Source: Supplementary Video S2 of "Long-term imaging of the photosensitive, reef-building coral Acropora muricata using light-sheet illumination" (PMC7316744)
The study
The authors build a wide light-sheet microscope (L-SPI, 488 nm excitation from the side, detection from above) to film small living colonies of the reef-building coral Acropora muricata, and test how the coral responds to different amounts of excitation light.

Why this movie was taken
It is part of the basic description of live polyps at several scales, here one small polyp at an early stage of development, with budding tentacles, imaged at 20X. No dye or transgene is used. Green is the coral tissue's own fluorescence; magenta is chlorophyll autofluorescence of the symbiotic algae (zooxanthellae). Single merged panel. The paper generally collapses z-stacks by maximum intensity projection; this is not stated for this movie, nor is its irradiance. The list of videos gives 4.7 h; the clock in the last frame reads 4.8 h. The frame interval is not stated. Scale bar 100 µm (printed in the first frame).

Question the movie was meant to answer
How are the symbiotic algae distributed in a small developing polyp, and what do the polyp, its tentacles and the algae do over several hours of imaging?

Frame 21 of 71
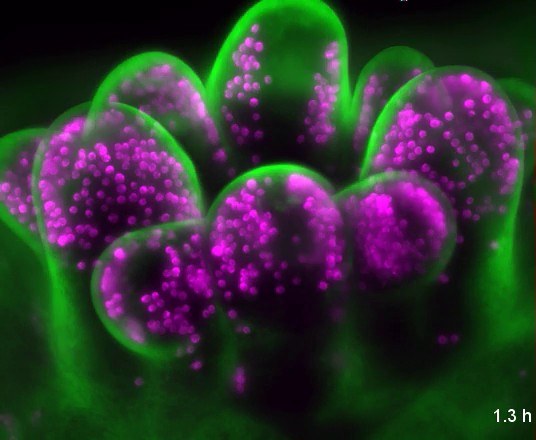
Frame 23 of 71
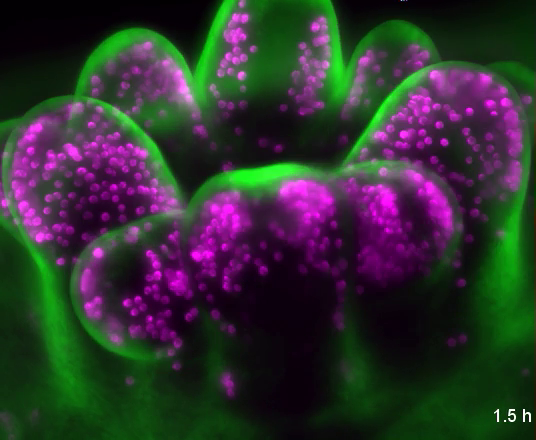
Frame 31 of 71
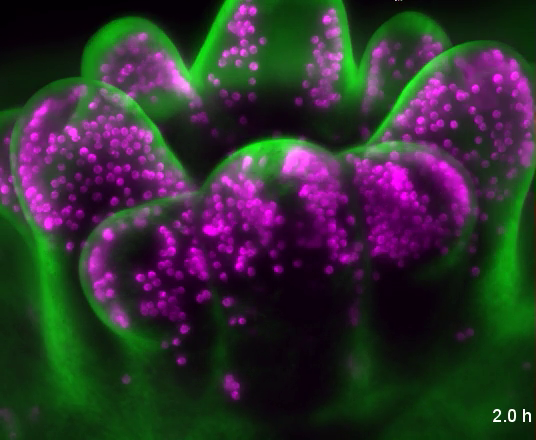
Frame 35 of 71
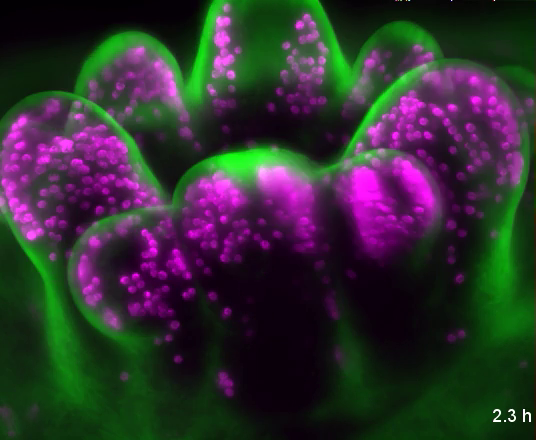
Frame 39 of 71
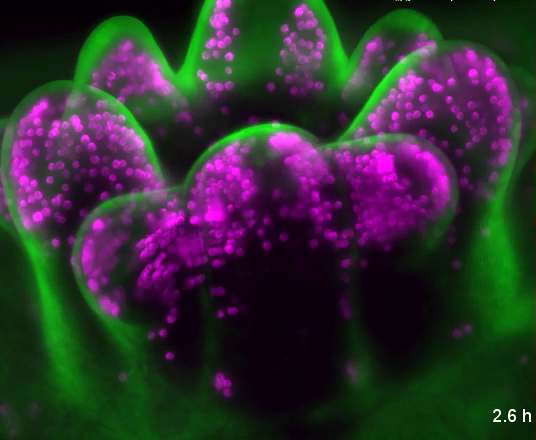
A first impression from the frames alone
One bud repeatedly contracts again by itself while the rest of the crown is recovering. Seen in the frames: the front right bud narrows, and its algae crowd or blur, shortly after several broad contractions. It does so at 1.3 h after the 1.2 h contraction, at 2.3 h after 2.1-2.2 h, at 3.0 h after 2.9 h, at about 3.9 h after 3.5-3.6 h and at 4.4 h after 4.3 h. In most cases it re-expands within one or two intervals while its neighbours are already extending. The delay is usually one or two frames but longer after 3.6 h, and at 1.7 h the bud narrowed with the crown. The notes treat each event as a separate local twitch. Inference: this sector may respond late or fire an after-contraction, as expected if excitation or cavity fluid returns by a fixed route, or if this bud has a lower threshold. Five examples in one polyp are suggestive only, and other buds also twitch alone.

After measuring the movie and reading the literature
Coral tentacle buds twitch; no proven after-twitch
In one young coral polyp filmed for about five hours, single tentacle buds do twitch, but the claim that one bud contracts again by itself after the whole crown contracts fails: of five cited events only one was clearly alone, and other buds twitched as often in the same time window.

The decisive tests went against the claim or could not be run. Width-versus-height cross-correlation failed because the bud's rim is lost in blurred frames, and nothing here resolves seconds. The test that could be run, whether other buds twitch as often after a crown contraction, came out against it.

The young polyp is restless. Its buds lengthen slowly, shorten together from time to time, and between these shared contractions single buds or neighbouring pairs bend, shrink or smear. The claim was that the front-right bud contracts again by itself while the crown recovers. All five cited deformations are visible; only one of five is clearly solitary.

At 1.3 h the front-right bud changes most, but the front-central tip falls 18 pixels in that very frame; the frame before is extended. This is one contraction, not a second. At 2.3 h and 3.9 h the front-central bud is at least as deformed, and at 4.4 h both blur. The 3.9 h event also comes four to five frames late. At 3.0 h front-right moves alone, yet the front-central tip is still sinking.

I scored how poorly each bud matched its own neighbouring frames. With crown events taken from non-adjacent buds, 3 of 6 front-right events fell one or two frames after a crown peak (p=0.08), against 4 of 6 for front-left (p=0.04), 3 of 8 for back-right and 2 of 6 for the back bud. Two solitary events fell in that window for front-right, but also for each of those two back buds.

Some results point the other way. Using the reader's times, front-right has a lag-one excess (p=0.01) shared only weakly by front-central and not by the side buds; those times were chosen with this bud in view. Independent event lists gave p=0.06 at one lag. With so few events, in one polyp, a weak tendency remains possible.

Timing is also blurred by the method: the paper generally steps corals through the sheet and projects the stack. Streaked algae beside sharp neighbours suggest motion during a stack, so order within a frame is unreliable (inference).

Selected frames of three other movies show tentacles contracting singly or in small groups. The source paper plots whole-polyp expansion only, in the figures viewed. Peptide-induced contraction of isolated coral tentacles is known.

Verdict: local twitching is seen and ordinary; its cause is untested. A solitary after-contraction particular to this bud is not supported.

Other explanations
1. Motion within a stack distorts order. FOR: the sample is stepped through the sheet and stacks are collapsed by maximum projection (general method, not stated for S2); single buds are streaked beside sharp neighbours (FC frame 19, L frame 36, FR frames 20, 45). AGAINST: FR is still small and sharp in frame 21; it cannot explain lags beyond one frame. Contributes to apparent order within a frame: about 60%, untested because stack duration and z-order are not given.
2. Fixed FR after-contraction (returning excitation or fluid). FOR: frames 45 and 64-65, p=0.06-0.08. AGAINST: lags range 0-5 frames, 3 of 5 events include FC, FL has a stronger excess. About 7%.
3. Lower FR threshold. AGAINST: at threshold 2 FR has 6 events, against R 9, BR 8, FC 6, FL 6, BC 6, L 5, BL 5. About 4%.
4. Mechanical pull or shadow from FC. FOR: FC deforms in frames 8, 35, 57-58, 65 and in frame 44 just before FR. AGAINST: FC flattens at frame 23 without clear FR change. Untested; may contribute (about 25%, overlapping the best explanation).
5. Light-induced twitching: cannot be excluded; no low-light control for this polyp.
Probabilities overlap where mechanisms can combine.

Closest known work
Nearest opened: PMC7287070 (passages). In the stony coral Euphyllia ancora, GLWamide peptides contract isolated tentacles, isolated mouth tissue and whole polyps. Same: tentacle contraction, possible without the polyp. Differs: peptide-induced, no timing of individual tentacles after a spontaneous contraction.
PMC7452734 (passages). Hydra has spontaneous contraction bursts and separate neuronal circuits; it cites Rushforth and Burke 1971 on pacemaker activity of isolated tentacles (title only, not opened). Same: spontaneous contractions. Differs: hydrozoan, body column.
Not opened, abstracts only: PMC12377810 (pulsating corals); PMC10396340 and PMC5698334 (Hydra body contractions).
Left as new: nothing established. No tentacle-specific after-contraction was found in six searches, but it is not shown here either.

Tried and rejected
FR width by fixed threshold jumped between the rim and the inner dark streak; rim tracing leaked in blurred frames 8, 20, 45, 58. Width-versus-crown cross-correlation therefore could not be done; the shape-anomaly score replaced it. Back-tentacle tip height was lost when the tip left the field or the front bud entered the column; its permutation row, which showed no FR excess, is discarded. First anomaly script gave no output; rerun in a check. The reader's event times are not an independent test: chosen with FR in view, and the 1.2 h contraction is really in frame 20. Not possible: second-scale sampling, calcium imaging, stack order.

